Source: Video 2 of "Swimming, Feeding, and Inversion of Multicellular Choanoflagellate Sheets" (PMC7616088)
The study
The authors build fluid-dynamical and mechanical models of Choanoeca flexa, a choanoflagellate whose cells adhere by the tips of their collar microvilli into a curved sheet, without extracellular matrix. Each cell has one flagellum. The sheet exists in two forms of opposite curvature: flag-in (flagella pointing towards the center of curvature) and flag-out (the opposite arrangement).

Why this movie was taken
It is one of a pair of recordings, one per form, used to measure flagellar characteristics as inputs to the models. The supplement identifies this one as the flag-out form. It is a single-panel greyscale view without fluorescent markers; the contrast looks like transmitted light, but the method is not stated in the text available. High-speed imaging is acknowledged. A small clock is printed at top left but is not reliably legible, and the frame interval is not known. The supplement mentions 10 µm scale bars, but none is visible in the two frames checked. No drug or genetic treatment is mentioned.

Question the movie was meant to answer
How do the flagella of cells in a flag-out sheet move, and what are the geometry and timing of their beat?

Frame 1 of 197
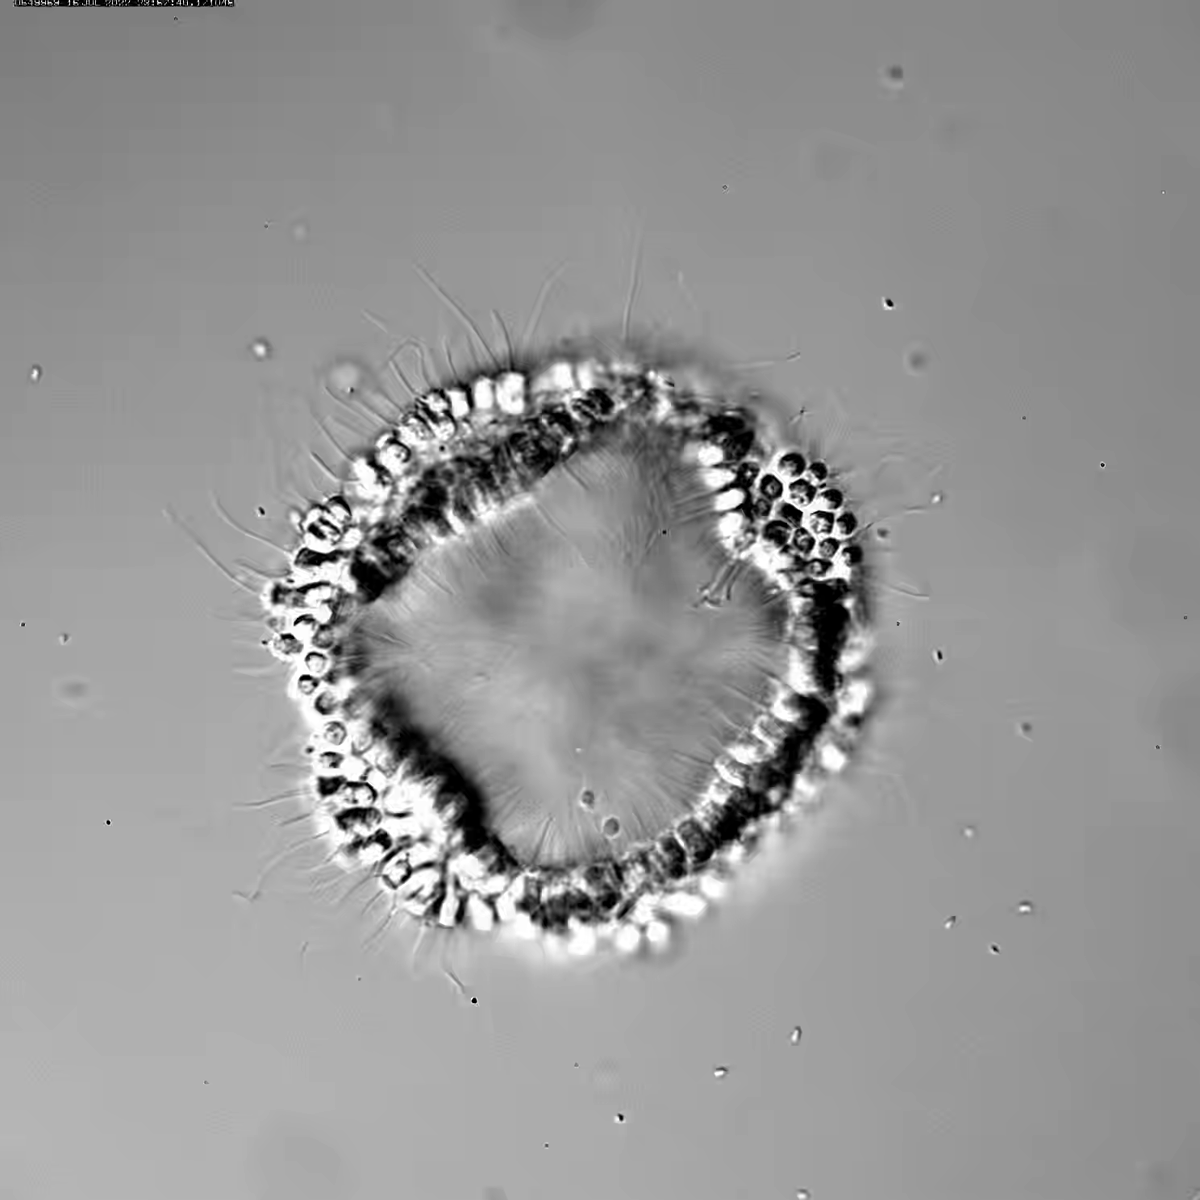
This is a colony of *Choanoeca flexa*, a close unicellular relative of animals whose cells form a living sheet without extracellular matrix. Each cell carries one flagellum ringed by a collar of actin-filled microvilli, and neighbours adhere by their collar tips. In other work, beating flagella draw water through collars that trap bacteria, and actomyosin contraction at the cells' apical ends flips the sheet's curvature after a light-to-dark change. Flag-in sheets feed better, whereas flag-out sheets swim faster. The recording is meant to yield the flagellar geometry and timing that set these flows.

The sheet is curved into a rounded, irregular colony, with cell bodies in a thick ring and a closely packed patch seen end-on at one side. Long, single, curved filaments project from the ring into the surrounding water, as expected for flagella in the flag-out form. They point in varied directions and bend differently, but one frame cannot establish beating or synchrony. Finer striations also extend inward, probably collar microvilli, perhaps with some flagella. Because a cell's collar and flagellum share one pole, filaments on both sides suggest folded or overlapping parts of the sheet, so the flag-out identity rests partly on the supplement. Small particles nearby may be bacterial prey.

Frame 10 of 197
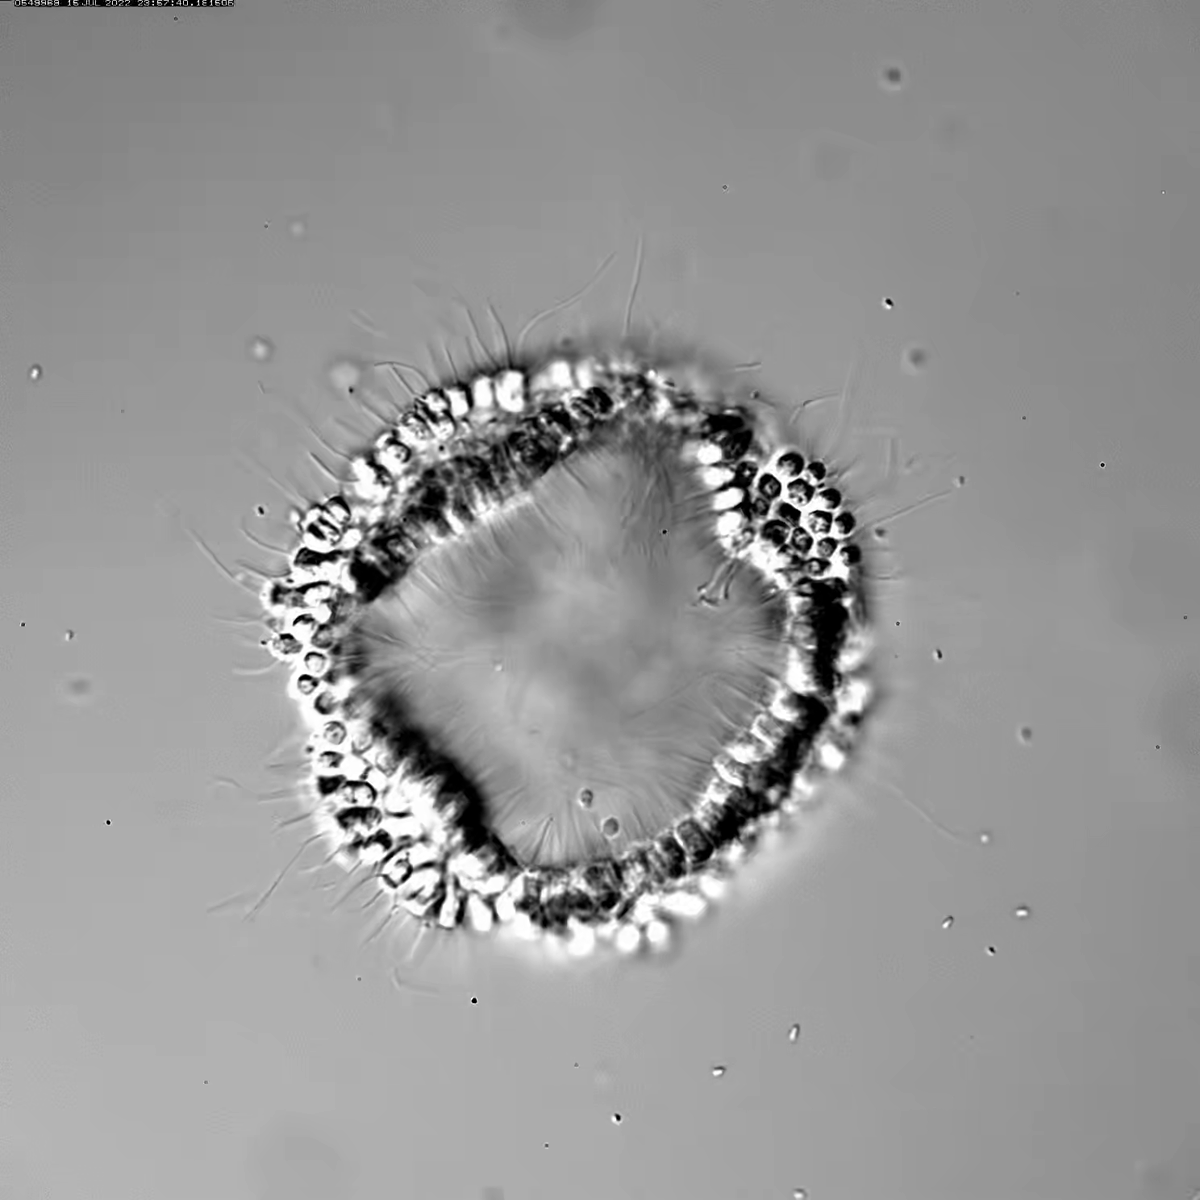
The outer flagella are beating while the sheet stays almost rigid. Filaments along the outer rim have changed bend and direction: one at the top now arcs farther outward, and several around the end-on patch and lower flank have new shapes. The cell bodies keep their positions and neighbours. This is what dynein-driven axonemal bending would produce, since Brownian motion would not reshape such long filaments so much while the cells stay still. Nearby flagella show different curves, giving no sign of a shared phase, although some pass out of focus, so individual strokes cannot be followed fully.

Within the cavity, a splayed group of filaments beside the patch barely changes, which fits actin-supported collar microvilli. Finer wavy filaments elsewhere inside do shift, so some inward-facing flagella are probably present too. A small particle in the cavity drifts slightly, perhaps carried by flow. The curvature is unchanged, with no sign of apical contraction or inversion.

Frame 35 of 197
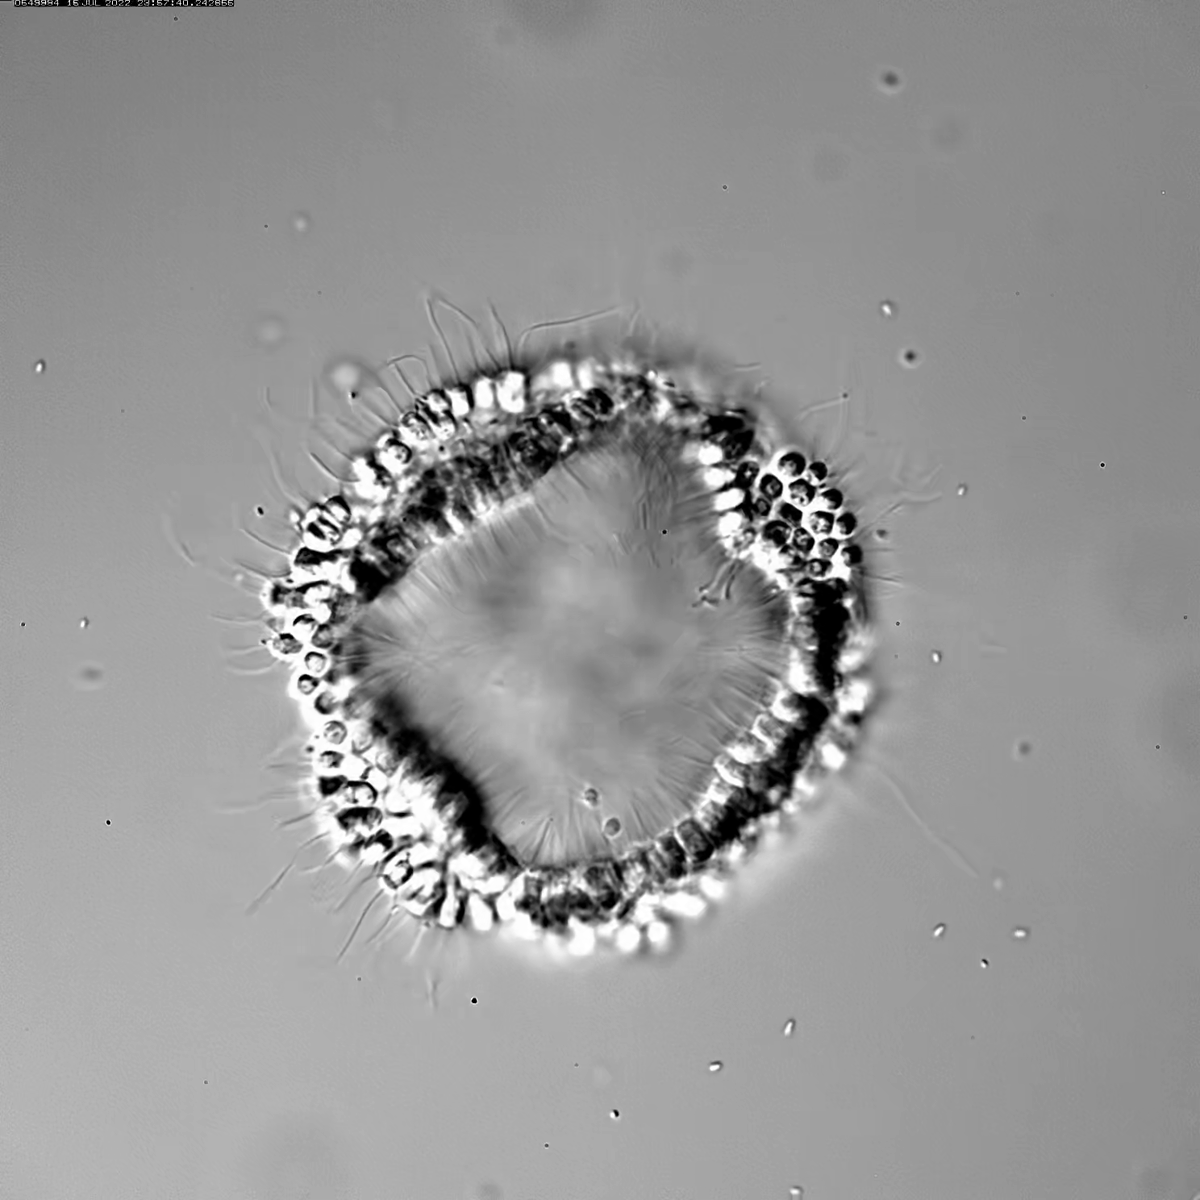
The sheet's flagella keep beating independently and move the surrounding water, while the colony itself neither travels, turns nor changes curvature. About 51 ms passes by the clock, long enough for more than one beat. On the upper rim, one flagellum has folded into a steep hook, the same posture it took just under 30 ms earlier, so it beats at roughly 33 Hz. A neighbour behaves quite differently: it sinks slowly outward in a stiff arc until it lies almost parallel to the sheet, without oscillating. Other flagella hold different shapes, so there is still no sign of a shared phase.

Particles beside the colony have moved, inward on one flank and along the sheet on the other. These differing directions fit flagellar pumping better than uniform drift, though some particles may be swimming bacteria. Cells hold their places despite this forcing, so collar adhesion bears the load, and the colony is probably held against a surface. The small cavity particle wobbles by under a cell width with little net travel, weakening my earlier suggestion of steady flow there.

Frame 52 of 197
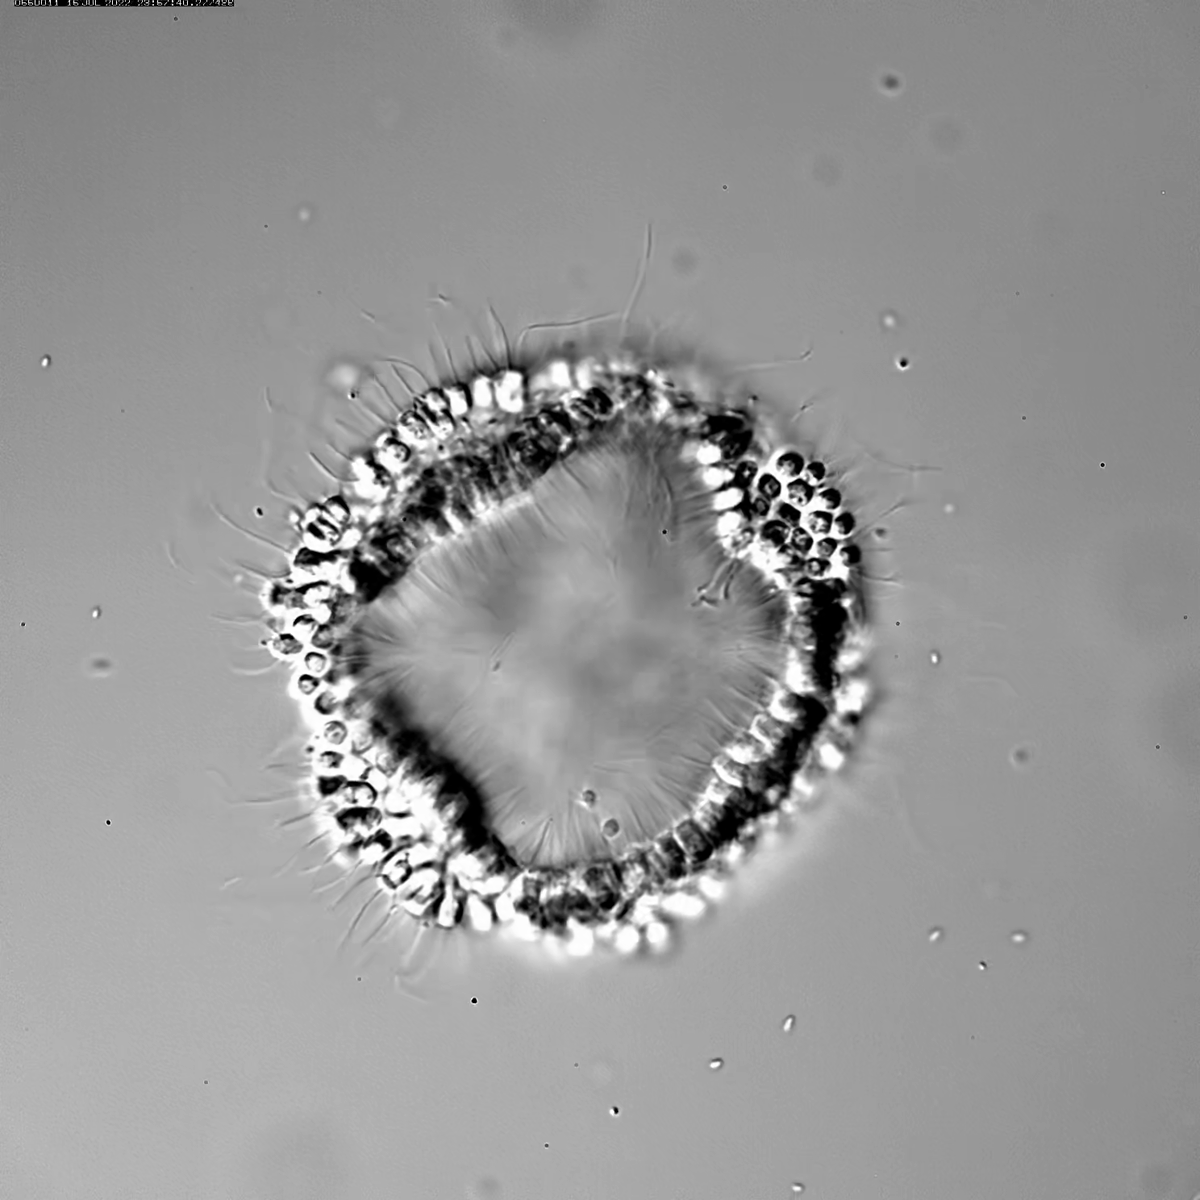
The flagella are keeping up their beat and drawing water toward the colony, which again neither shifts nor changes curvature over what the clock suggests is about 0.035 s. On the upper rim, the hooked flagellum has left that posture and another now extends almost straight outward. The one lying along the sheet looks much the same, so it may be slow, stalled, or caught at a similar phase. The long flagellum on the opposite lower flank has swept away, probably out of focus.

Suspended particles creep inward on both flanks, climbing on one side and descending on the other. This strengthens the case for flagellar pumping over uniform drift.

Inside the cavity, long fine filaments repeatedly change shape beyond a nearly unchanged collar fringe, supporting active inward flagella. A tiny body there moves only slightly and becomes aligned with a filament, perhaps touching it or swimming. Two rounded particles stay close to the collars, possibly retained prey, though no ingestion is visible.

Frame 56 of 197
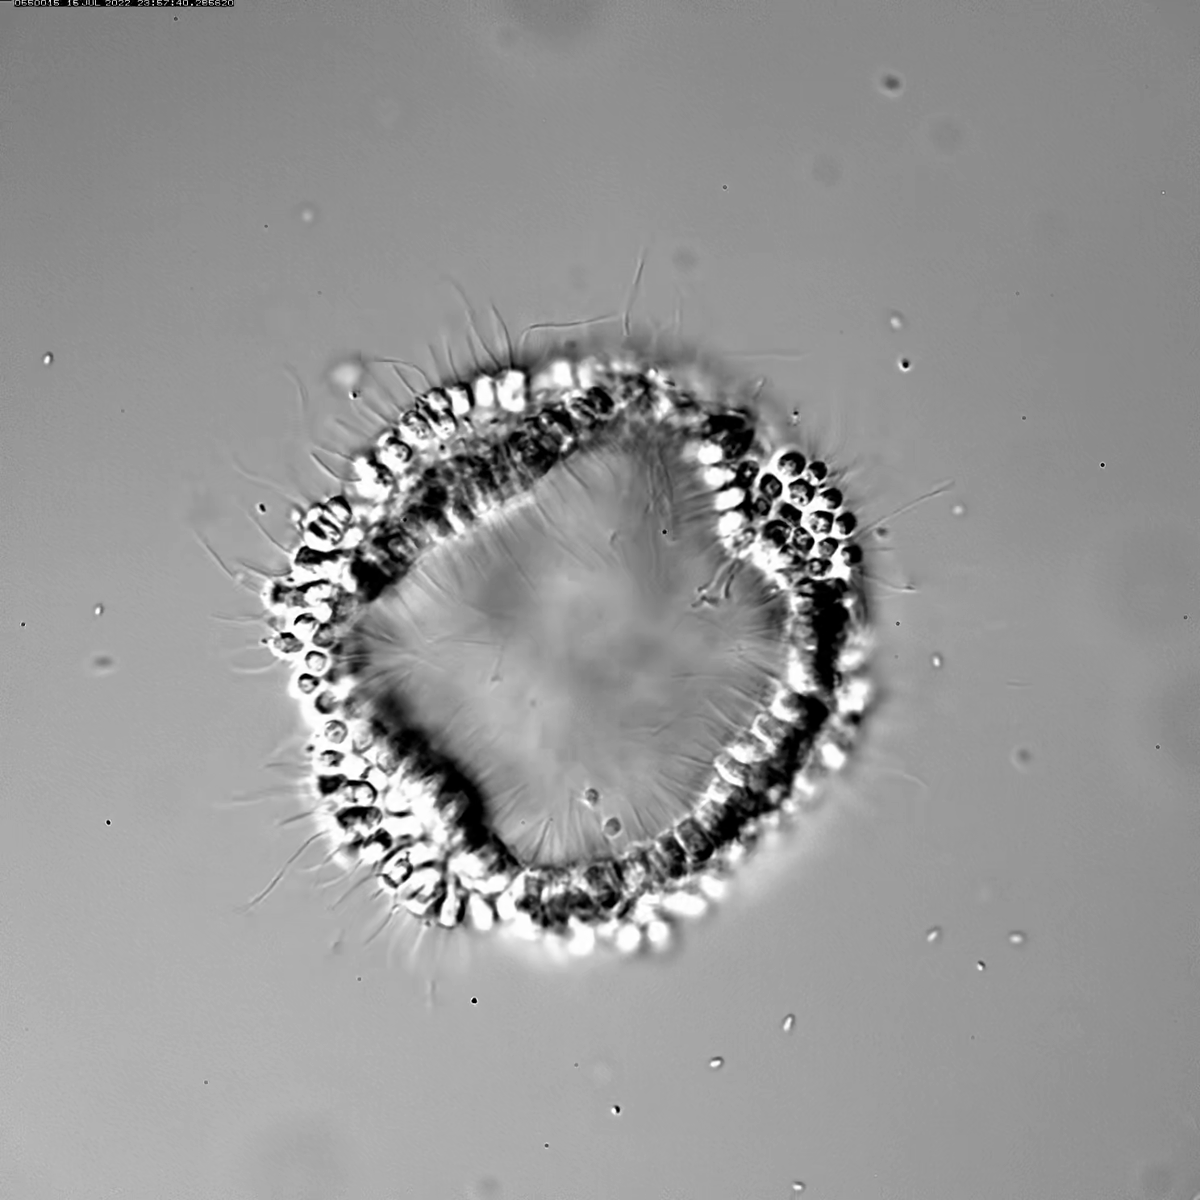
The flagella are each moving through part of a beat, and this interval is short enough (about 8 ms by the clock) to follow that progression. On the upper rim the outward flagellum bends and leans over, and its neighbours to one side extend in a fresh arc. On the opposite flank, long flagella come into view at different angles, still without a shared phase. The flagellum lying along the sheet stays put throughout, so chance sampling at one phase no longer explains it; it is probably stalled or very slow.

Two particles near the end-on patch move outward, one beside a flagellum that has just changed direction, while those on the opposite flank edge inward. This qualifies my earlier claim of inflow on both sides: waves travelling toward flagellar tips would probably expel water locally and draw it in elsewhere. In the cavity, the tiny body shifts with its filament, so it may be attached or part of a flagellum. Curvature and cell neighbours are unchanged.

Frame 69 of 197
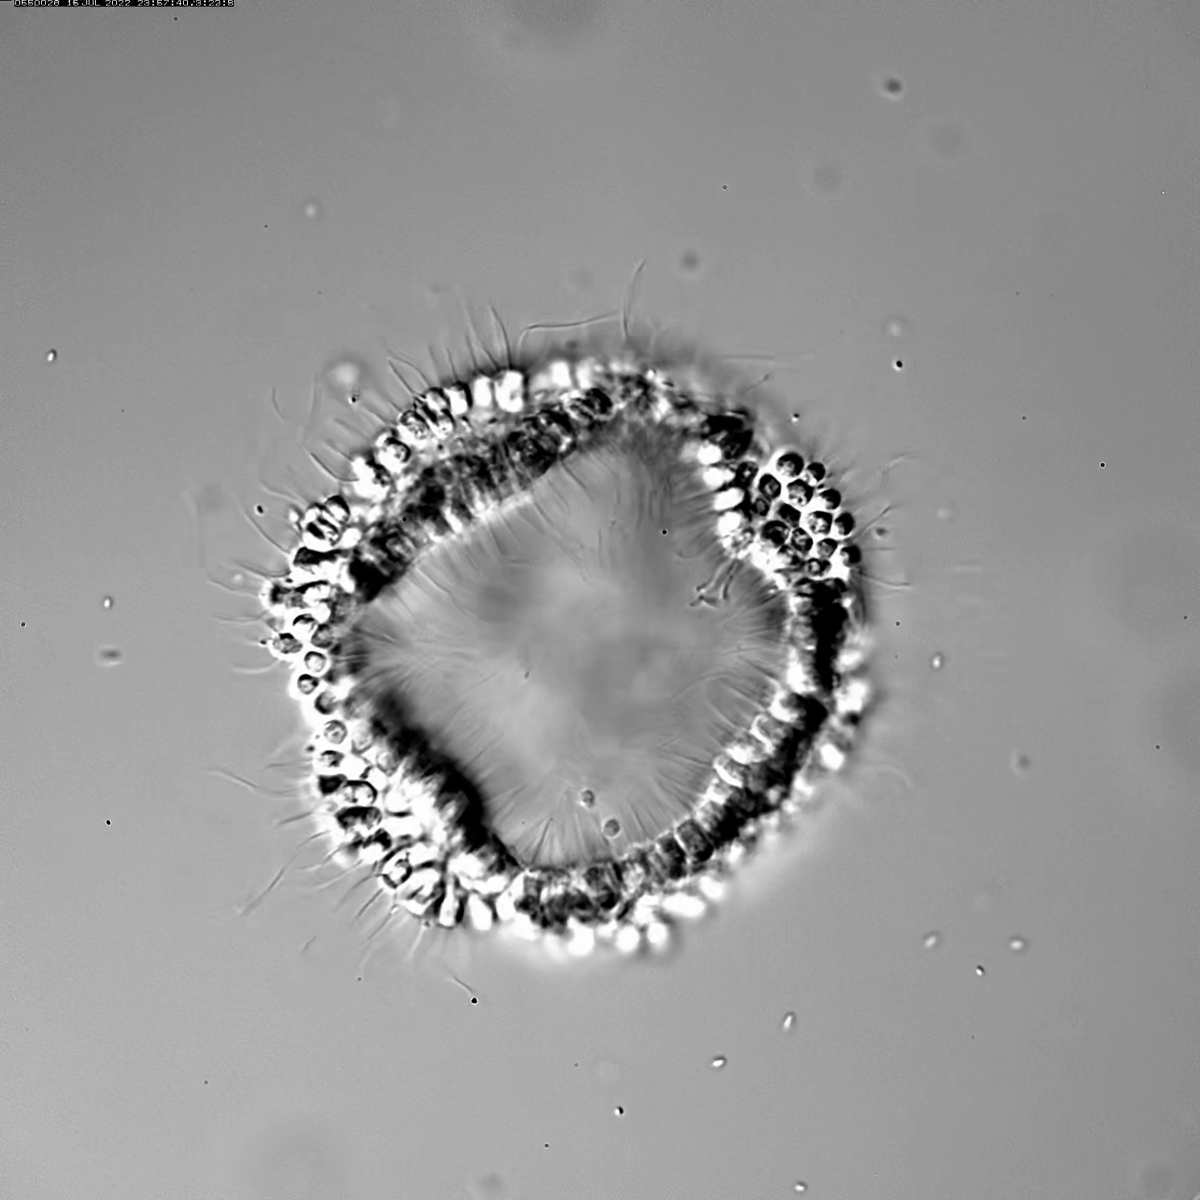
Flagella keep bending independently while the collar-linked sheet holds its shape, and water is being drawn in on both flanks over about 27 ms by the clock. The flagellum beside the end-on patch has swung to a new angle, and others below the colony and on the opposite flank show new curves with no shared phase. The one lying along the upper rim still barely moves, strengthening the case that it is stalled or very slow.

Several suspended particles approach from opposite sides, including one beyond the patch, so the outward motion there was probably transient, part of the back-and-forth flow of each stroke. In the cavity, the tiny body moves about one cell width toward the centre, mostly in one short step. That suggests a flagellar push, or a body carried on a flagellum, more than steady swimming. It made a similar swing about 57 ms earlier and then returned, so the push seems to repeat.

